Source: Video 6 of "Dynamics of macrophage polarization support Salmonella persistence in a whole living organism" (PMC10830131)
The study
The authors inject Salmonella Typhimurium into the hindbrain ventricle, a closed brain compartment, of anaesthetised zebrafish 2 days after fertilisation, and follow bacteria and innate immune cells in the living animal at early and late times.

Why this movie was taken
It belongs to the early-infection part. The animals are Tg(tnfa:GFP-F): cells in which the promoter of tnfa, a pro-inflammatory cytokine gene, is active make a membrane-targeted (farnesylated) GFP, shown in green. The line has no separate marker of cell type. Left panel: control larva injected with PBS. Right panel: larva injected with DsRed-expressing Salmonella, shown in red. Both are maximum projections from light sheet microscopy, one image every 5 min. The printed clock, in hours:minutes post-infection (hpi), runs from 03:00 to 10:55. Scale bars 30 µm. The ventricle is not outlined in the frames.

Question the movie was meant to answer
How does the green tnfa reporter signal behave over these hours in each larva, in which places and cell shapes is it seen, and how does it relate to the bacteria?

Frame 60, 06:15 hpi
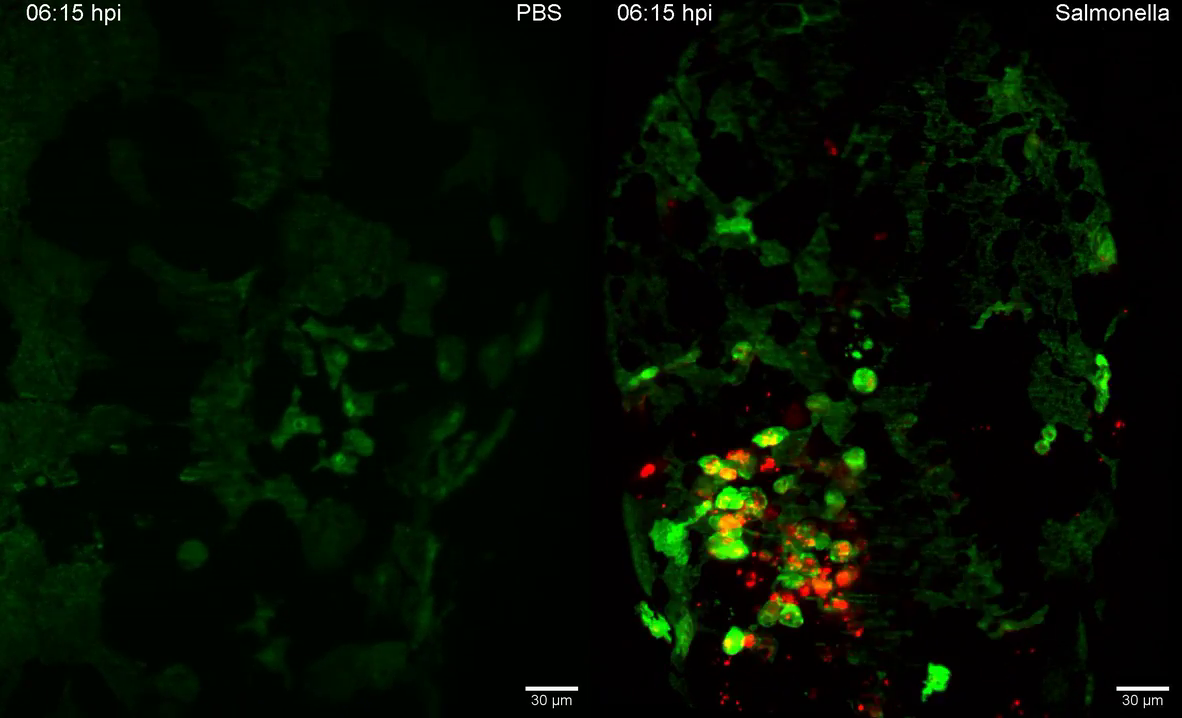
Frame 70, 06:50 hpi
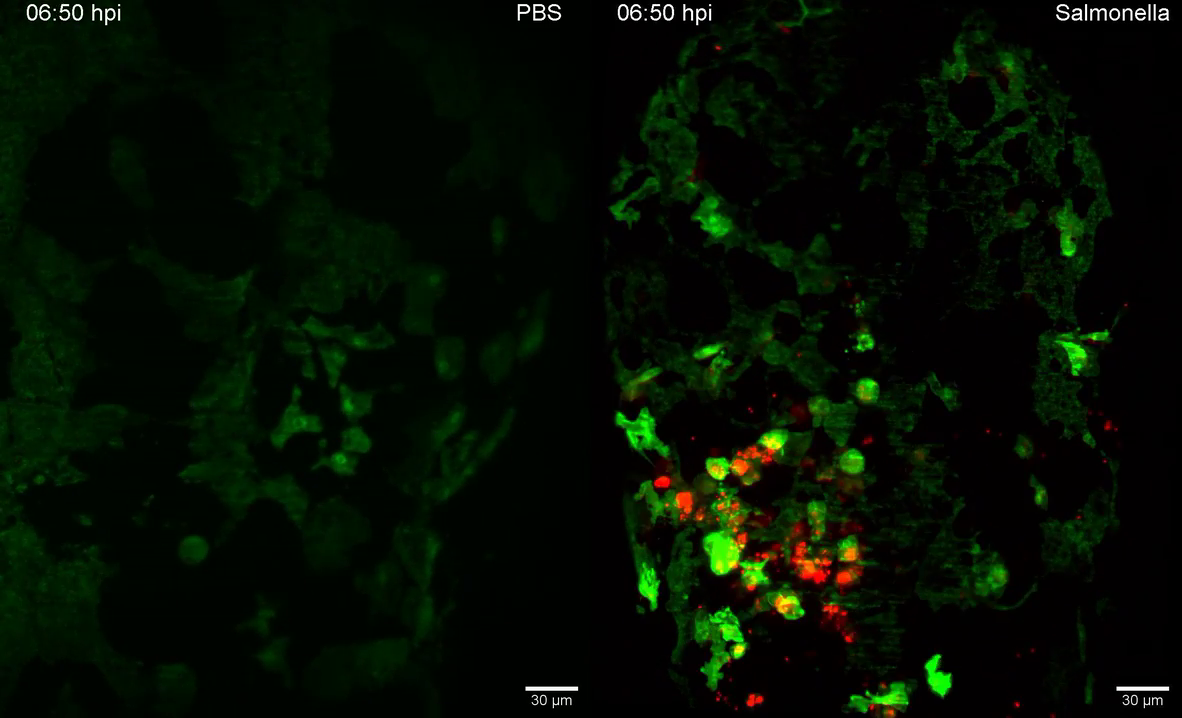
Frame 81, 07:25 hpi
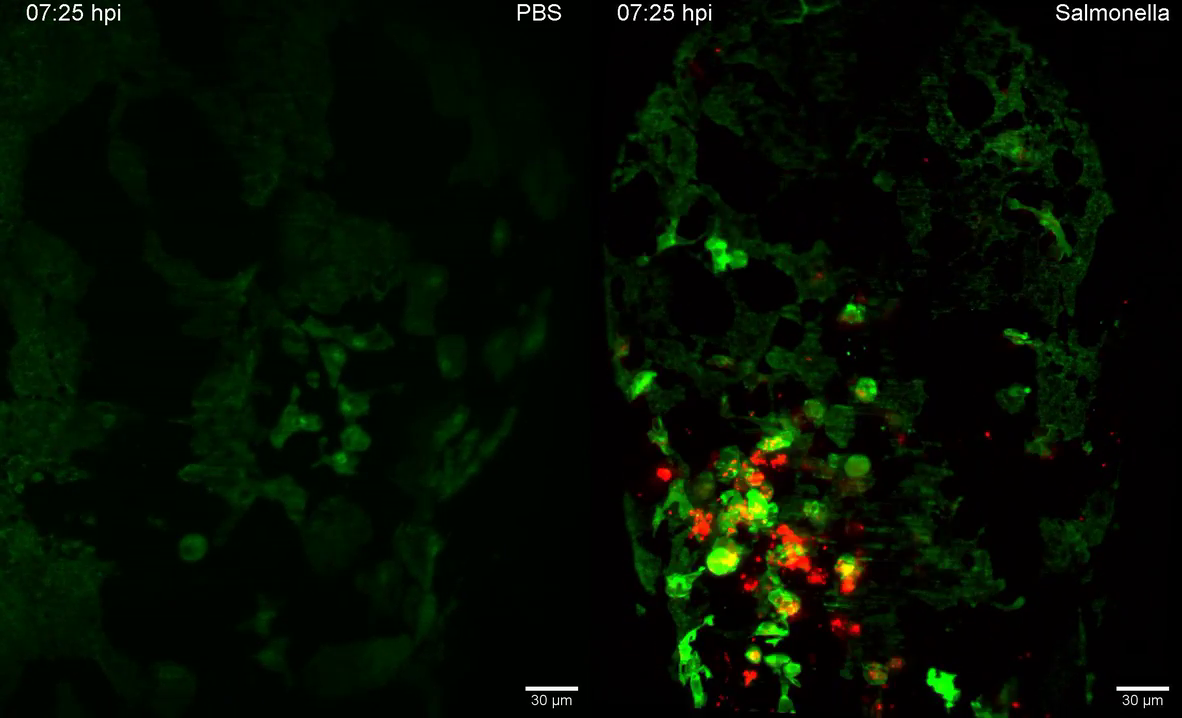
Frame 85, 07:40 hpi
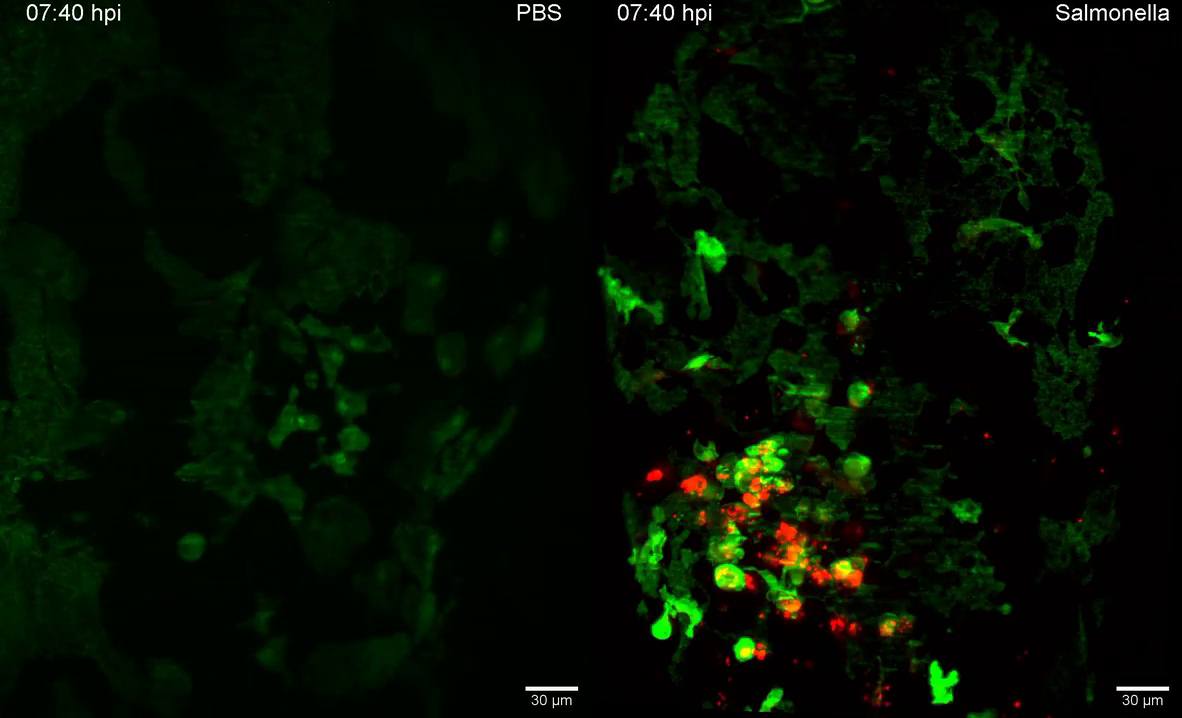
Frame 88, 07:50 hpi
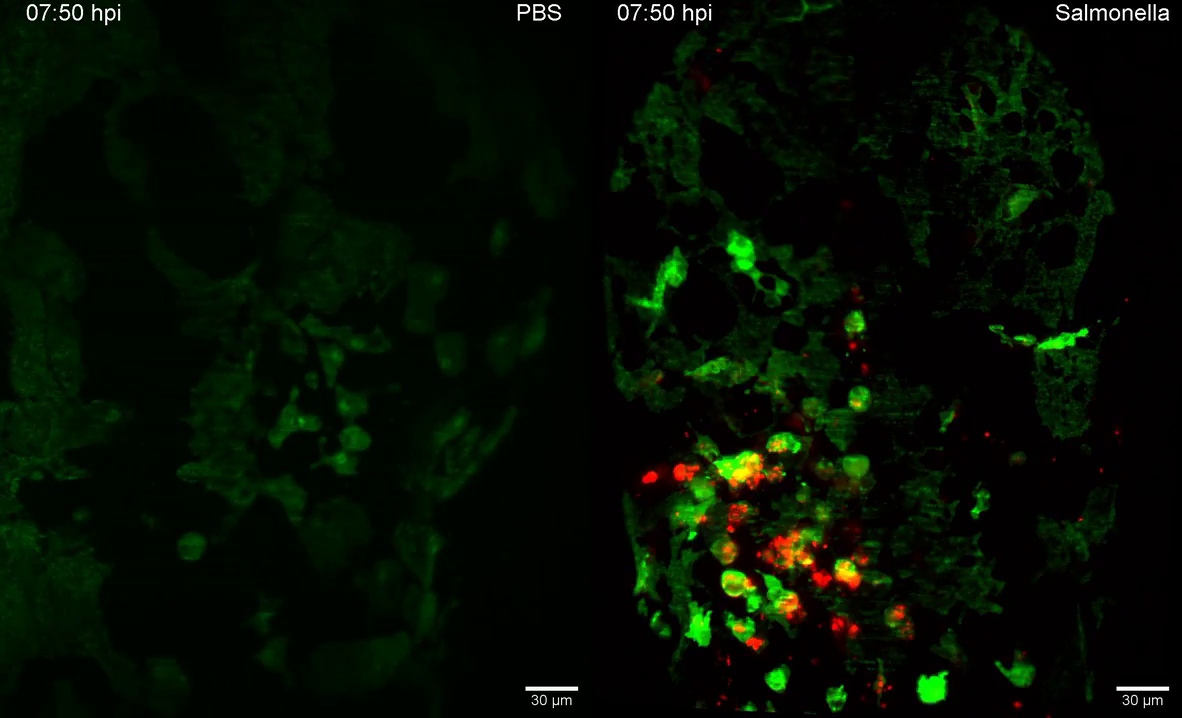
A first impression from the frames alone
A loaded phagocyte leaves reporter-positive droplets behind, and a separate GFP- and DsRed-containing body then persists at that spot for hours. Seen: the solitary cell tapers at 05:50. By 06:00 a round body lies about 20 µm nearer the mass with a trail of GFP droplets behind it. By about 07:00 the droplets give way to an isolated, shape-changing body with DsRed that remains to the end, while the round body later crawls to the mass. Inference: the cell may have split off large membrane packages carrying bacteria, or partly fragmented and survived, or a second phagocyte may have come to clear the debris. Shedding of infected material by a cell that stays viable would be an unexpected route for placing bacteria away from the mass.

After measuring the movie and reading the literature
Infected cell sheds droplets; another probably takes them
In one infected zebrafish larva, an immune cell full of bacteria broke off a string of green membrane droplets with no clear bacterial signal, and within an hour most droplets vanished as a separate green, bacteria-carrying body, probably another immune cell, appeared there and stayed for hours.

One event in one larva. A solitary phagocyte carrying DsRed Salmonella sits in front of the main infected mass. At 05:50 hpi its rear tapers, and by 06:00-06:05 the tail has broken into four to six green droplets of about 3-7 um. The main body rounds up about 22 um closer to the mass. An automatic search fired at nine consecutive time points here and at only two isolated frames elsewhere in the infected panel. Every third frame is a duplicate and was dropped.

The first reader suggested packages carrying bacteria. The main droplets have a red-to-green ratio of about 0.1, within the range of flat green cells, while the round body keeps its bright red patch. Against this reading, a few small or upper droplets have higher ratios beside other red objects, and parent red drops by about 30%, so minor loss of bacteria is not excluded.

The persistent body is better explained as another cell, an alternative the first reader also listed. Red objects with almost no green were near the site at six of ten time points before it formed. At 06:50 a cell-sized ring lay over the lower droplets; five minutes later a similar body was 17 um away and most of those droplets had gone. It stayed to about 10:45, about 10 um across and changing shape. Uptake is inferred: this is a maximum projection, the jump is much faster than the body's later movement, and its red was not clearly above droplet level until later.

Two points stay open. The body's green is near the peak droplet total, but droplet green had already fallen by nearly half, and body green did not fade over almost four hours. Some is probably its own reporter; published engulfed EGFP fades fast. And the parent may have been alive or slowly dying: it stayed round and almost still for two hours and reached the mass by about 09:20 with a red object beside it.

The full sequence repeated in none of four other movies opened, two of them barely testable. In Video 1 one loaded macrophage breaks up into bacteria-containing pieces, so fragmentation occurs in this model.

The paper does not mention the event where I looked; Fig 6-supplement 1 shows a solitary cell just before it. Leukocyte fragments passing to other phagocytes are already described in zebrafish. I rate this a new example of a known behaviour.

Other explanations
1) Parent split off bacteria-laden packages that became the body: about 10%. For: same line; parent red fell about 30%; ring red at f70 is not above droplet level. Against: main droplets lack clear DsRed, none is cell-sized, the body forms in one interval and changes shape, red objects were there beforehand.
2) Parent was dying and fragmenting, its remnant persisting or being carried: about 35%, compatible with the clearance account. For: it rounds up, loses area, barely moves for about 2 h; a red object sits beside it when it moves (f100-112); Video 1 shows a full break-up. Against: it keeps membrane reporter and bacteria for over 3 h.
3) Rear-retraction beading or migrasome-like swellings of a healthy cell: about 30% for the shedding step. For: tapered rear, beads in line, forward movement. Against: large beads, rounding afterwards.
4) Droplets come from an unrelated cell: about 5%; they are continuous with the parent at 05:55-06:00.
5) Cells at different depths overlapping, with no uptake: about 20%. For: maximum projection; a dim green motile cell is already near; the 17 um jump. Against: the lower droplets go as the body leaves.
6) Imaging artefact: under 2%.

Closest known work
Nearest, opened as passages: PMC6746390. Zebrafish; phagosome shuttling from neutrophil to macrophage, efferocytosis of loaded neutrophils, and a statement that fragments of LIVING neutrophils passing to macrophages were reported earlier. Same: leukocyte pieces taken up by another phagocyte in vivo. Differs: fungi or beads, lineage-marked, cargo transferred. Left as new: only the setting, a Salmonella-loaded tnfa-reporter-positive donor whose main pieces show no clear bacteria, n = 1, uptake inferred.
PMC8298094 (passages): pioneer neutrophils stretch, bud and release cytoplasmic balloons and debris. Differs: dying neutrophils at a wound.
PMC12830592 (passages): Salmonella-induced death of zebrafish neutrophils and macrophages in yolk and ear; no fragment imaging in the passages read.
PMC11473597 (abstract only): migrasomes on retraction fibres.
PMC11578469 (abstract only): apoptotic vesicles engulfed by neighbouring cells in zebrafish.
PMC4521581 (abstract only): the tnfa:GFP-F line.

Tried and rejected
Bacterial packages: droplet red measured; main droplets are within the range of flat green cells, small and upper ones are ambiguous. Duplicate frames removed from time-point counts. Commonness: detector over the whole main movie. Detector counts in Videos 1 and 3 are not used, since crowded cells and bacteria-rich areas trigger it; only events seen by eye are. Green budget for acquired versus own label: inconclusive because of saturation, projection and about 40% swings.

